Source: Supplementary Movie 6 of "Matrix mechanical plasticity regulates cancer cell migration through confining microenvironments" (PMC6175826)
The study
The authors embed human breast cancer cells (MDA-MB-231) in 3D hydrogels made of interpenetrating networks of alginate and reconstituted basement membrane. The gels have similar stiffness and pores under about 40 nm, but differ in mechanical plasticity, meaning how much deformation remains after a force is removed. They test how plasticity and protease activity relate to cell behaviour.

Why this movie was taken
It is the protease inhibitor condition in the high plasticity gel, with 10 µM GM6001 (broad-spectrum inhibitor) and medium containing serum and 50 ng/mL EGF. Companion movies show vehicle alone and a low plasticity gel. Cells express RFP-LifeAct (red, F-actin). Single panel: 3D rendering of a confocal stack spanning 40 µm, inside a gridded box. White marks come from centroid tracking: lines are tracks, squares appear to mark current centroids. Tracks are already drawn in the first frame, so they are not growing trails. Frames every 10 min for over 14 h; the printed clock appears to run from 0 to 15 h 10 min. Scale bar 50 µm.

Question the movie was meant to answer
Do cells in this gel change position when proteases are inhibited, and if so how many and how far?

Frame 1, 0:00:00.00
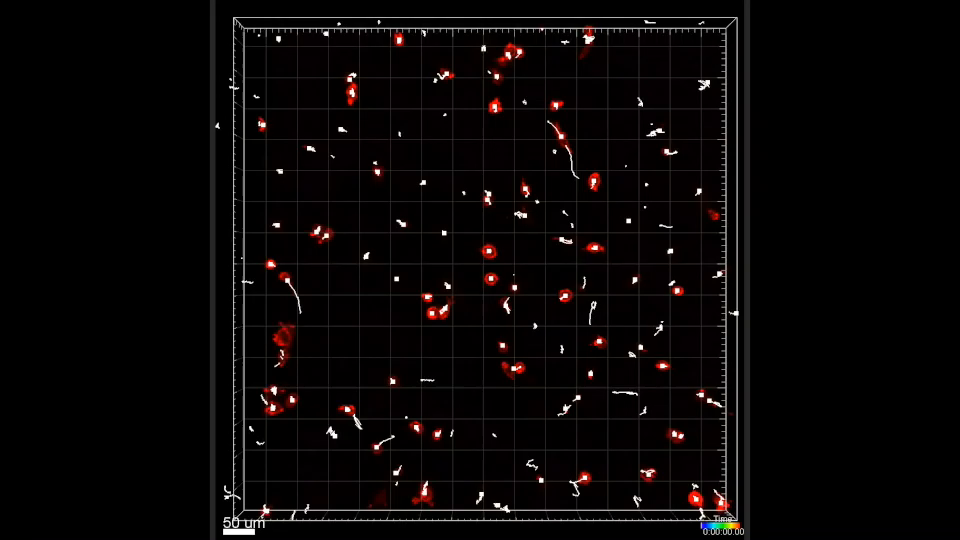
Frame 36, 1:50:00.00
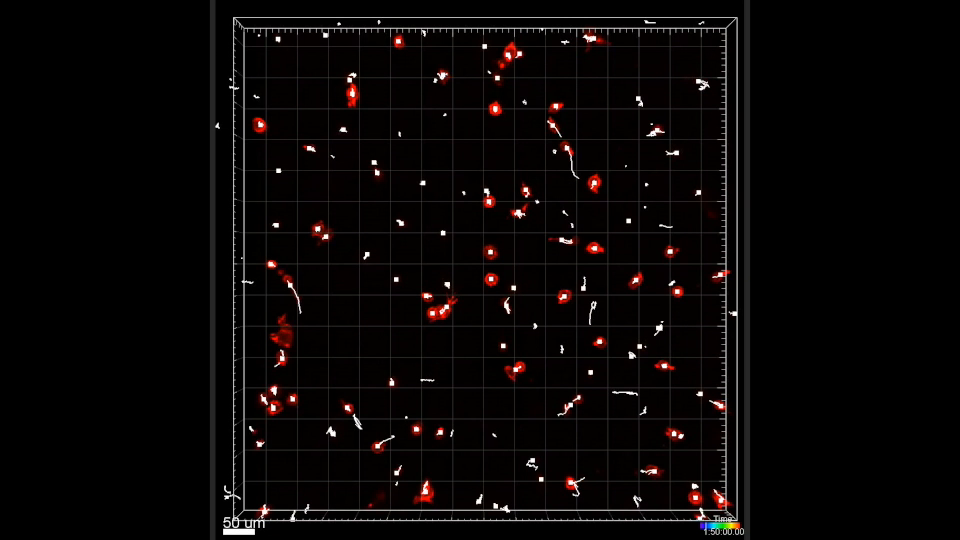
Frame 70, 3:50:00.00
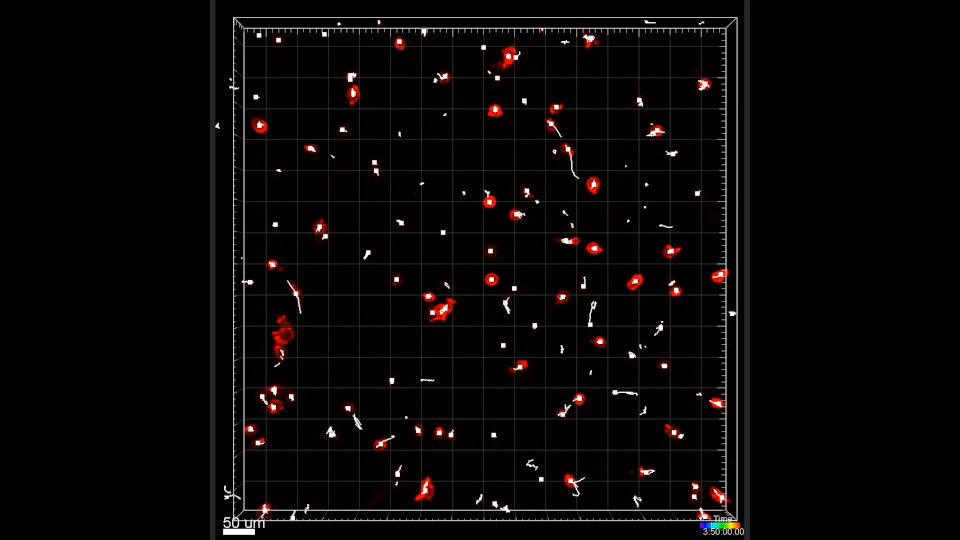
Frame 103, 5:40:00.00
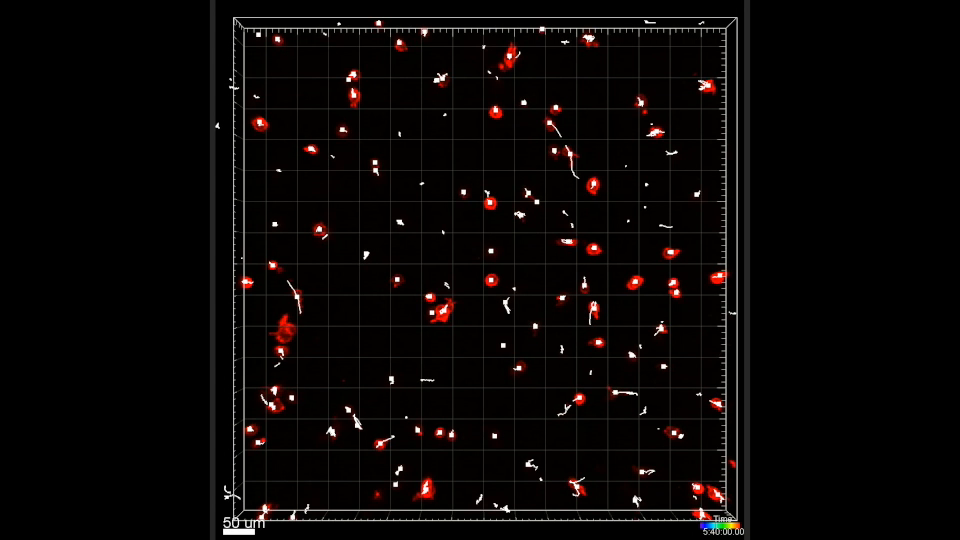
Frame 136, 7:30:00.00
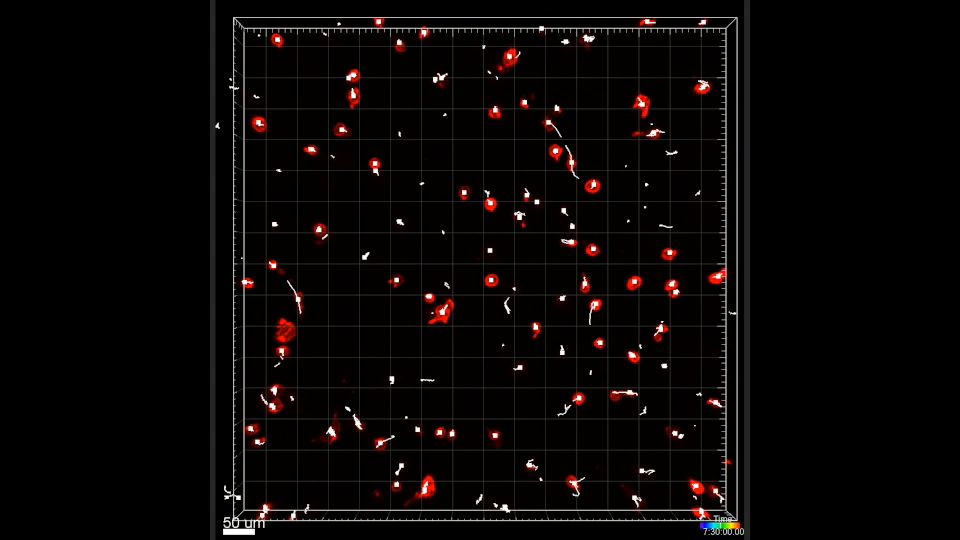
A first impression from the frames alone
One spindle becomes two bodies that leave in opposite directions along a nearly continuous lane. Seen: one elongated F-actin body with one centroid at 0:00 becomes two F-actin-rich bodies with separate centroids by about 0:20. They move apart along two tracks lying nearly end to end, to roughly 95 µm by 13:00. The upper body does most of its travel early and then stays put, while the lower one continues for hours. Inference: two daughters may inherit a passage opened along the spindle or division axis, so that division itself would start protease-independent migration. Alternatively, two touching neighbours repelled each other. The background mentions no link between division and migration.

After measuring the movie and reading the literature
Paired cancer cells part; only one travels far
In one mouldable gel with proteases blocked, a single elongated shape resolves into two near-equal bodies that ease apart within an hour, and hours later one of them pushes about 45 micrometres further, mostly beyond where the shape had been; whether the two are sisters, and whether their parting caused the journey, was not tested.

What cannot be tested comes first. There is no nuclear label, no matrix image and nothing before 0:00, so neither the kinship of the two bodies nor the cause of their travel can be settled. Everything below concerns one event.

The cells are breast cancer cells in a gel with pores far smaller than a cell, with proteases blocked. The reader saw one spindle become two bodies leaving in opposite directions, and suggested that division opens a lane and starts migration.

The event is real. At 0:00 there is one F-actin shape about 53 µm long. By 0:20 there are two centroids, and by 0:30 a dark gap separates two near-equal bodies. Separation grows from 29 to 93 µm by 13:00 and 101 µm by 15:00. Adjacent round cells stay within about 2 px.

Three details change the meaning. About 12 µm of the upper track is the jump when the tracker stops treating the pair as one object; real upper travel is 17.7 µm, just above the authors' 14 µm motility threshold. The lower body reaches only 11 µm by 5 h, then covers another 45 µm. And about three quarters of its path lies beyond the first shape's visible extent, with a protrusion going first.

Of the ten longest tracks in this movie, one begins with a split. Four others are bodies visible from the start with no split; five are dim, out of focus or ambiguous early, so this count is modest evidence. Late travel also occurs in a single cell (8.8 µm by 5 h, 31.6 µm by 11:40), but the authors' example cell moved early (29 of 48 µm by 5 h), so delay is not a rule. Against my reading, the split pair did produce one of the two longest tracks. No second convincing case appeared in the two independent movies opened.

Equal size and a quickly lost join favour late cytokinesis; overnight starvation and the lack of a visible mother leave neighbours equally possible.

The paper reports protrusion-opened lasting channels and intermittent speed under inhibitor, enough for the lower body's journey; nothing found there discusses division. Elongated division in collagen, mitotic pushing and an early burst in newly born mesenchymal cells are published; the burst differs from the late travel here.

Conclusion: a real single event, best read as a pair relaxing apart followed by ordinary channel migration. Division as trigger is not supported, and not excluded. Nuclear label and earlier imaging would settle it.

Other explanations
1. Division with inheritance of the spindle's passage, driving migration (0.12). For: opposite departure on one axis, equal bodies, one of the longest tracks. Against: hours of delay in the lower body, most of its path outside the initial footprint, no second case.

2. Late cytokinesis, then later migration not caused by it (about 0.35). For: narrow join, equal sizes, symmetric early shift. Against: no mother seen.

3. Two interphase neighbours end to end in one channel, with or without contact repulsion (about 0.45). For: the example migrating cell in this field also starts in line with a separate cell and moves away; touching pairs are present elsewhere. Against: no approach seen before 0:00.

4. Tracking or rendering artefact for the whole event (under 0.05). The centroid jump is an artefact of splitting one object; separation in raw red signal is real.

5. z drift of a tilted object giving apparent lateral motion (under 0.05). Neighbours do not shift laterally and the body changes shape behind a leading protrusion.

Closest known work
Nearest for the migration: PMC6175826 (source, searched and read in part): same cells and gel, protrusion-opened lasting channels, no proteases needed. Differs: no pair or division link found.

Nearest for division launching migration: PMC10553821 (opened, passages): newly born embryonic skin mesenchymal cells disperse in about 3 h of fast persistent motion, then low motility. Differs: tissue; here the lower body moved 8.7 µm by 3:20 and mostly after 5 h.

PMC4872764 (opened, passages): HT1080 and MDA-MB-231 often divide while elongated in 3D collagen, long axis predicting division axis. Differs: collagen; passages read do not report daughters' later migration.

PMC7887597 (opened, passages): dividing cancer cells push collagen along the mitotic axis; cites the same in alginate. Differs: elongation during mitosis, not hours of travel.

Left as new: one unlabelled example of a pair parting along one axis in this gel.

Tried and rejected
Automatic search for one-to-two blob splits lasting at least 5 time points recovered this event (main, frame 13) plus 10 others here, 5 in Movie 3 and 6 in Movie 5. I inspected only some: cells already touching, rising into focus or long-standing pairs, no convincing division. One event (280,271) reached 77 µm but is the example cell leaving a neighbour already separate at 0:00. No split in Movies 3 or 5 ended above 41 µm. No labelled division was available as positive control, so finding no others is weak evidence. A pair near (568,415) also moves apart but has two centroids from the start. I considered claiming that a delay is typical of migrators here: rejected, since 1 of 2 comparison cells moved early.

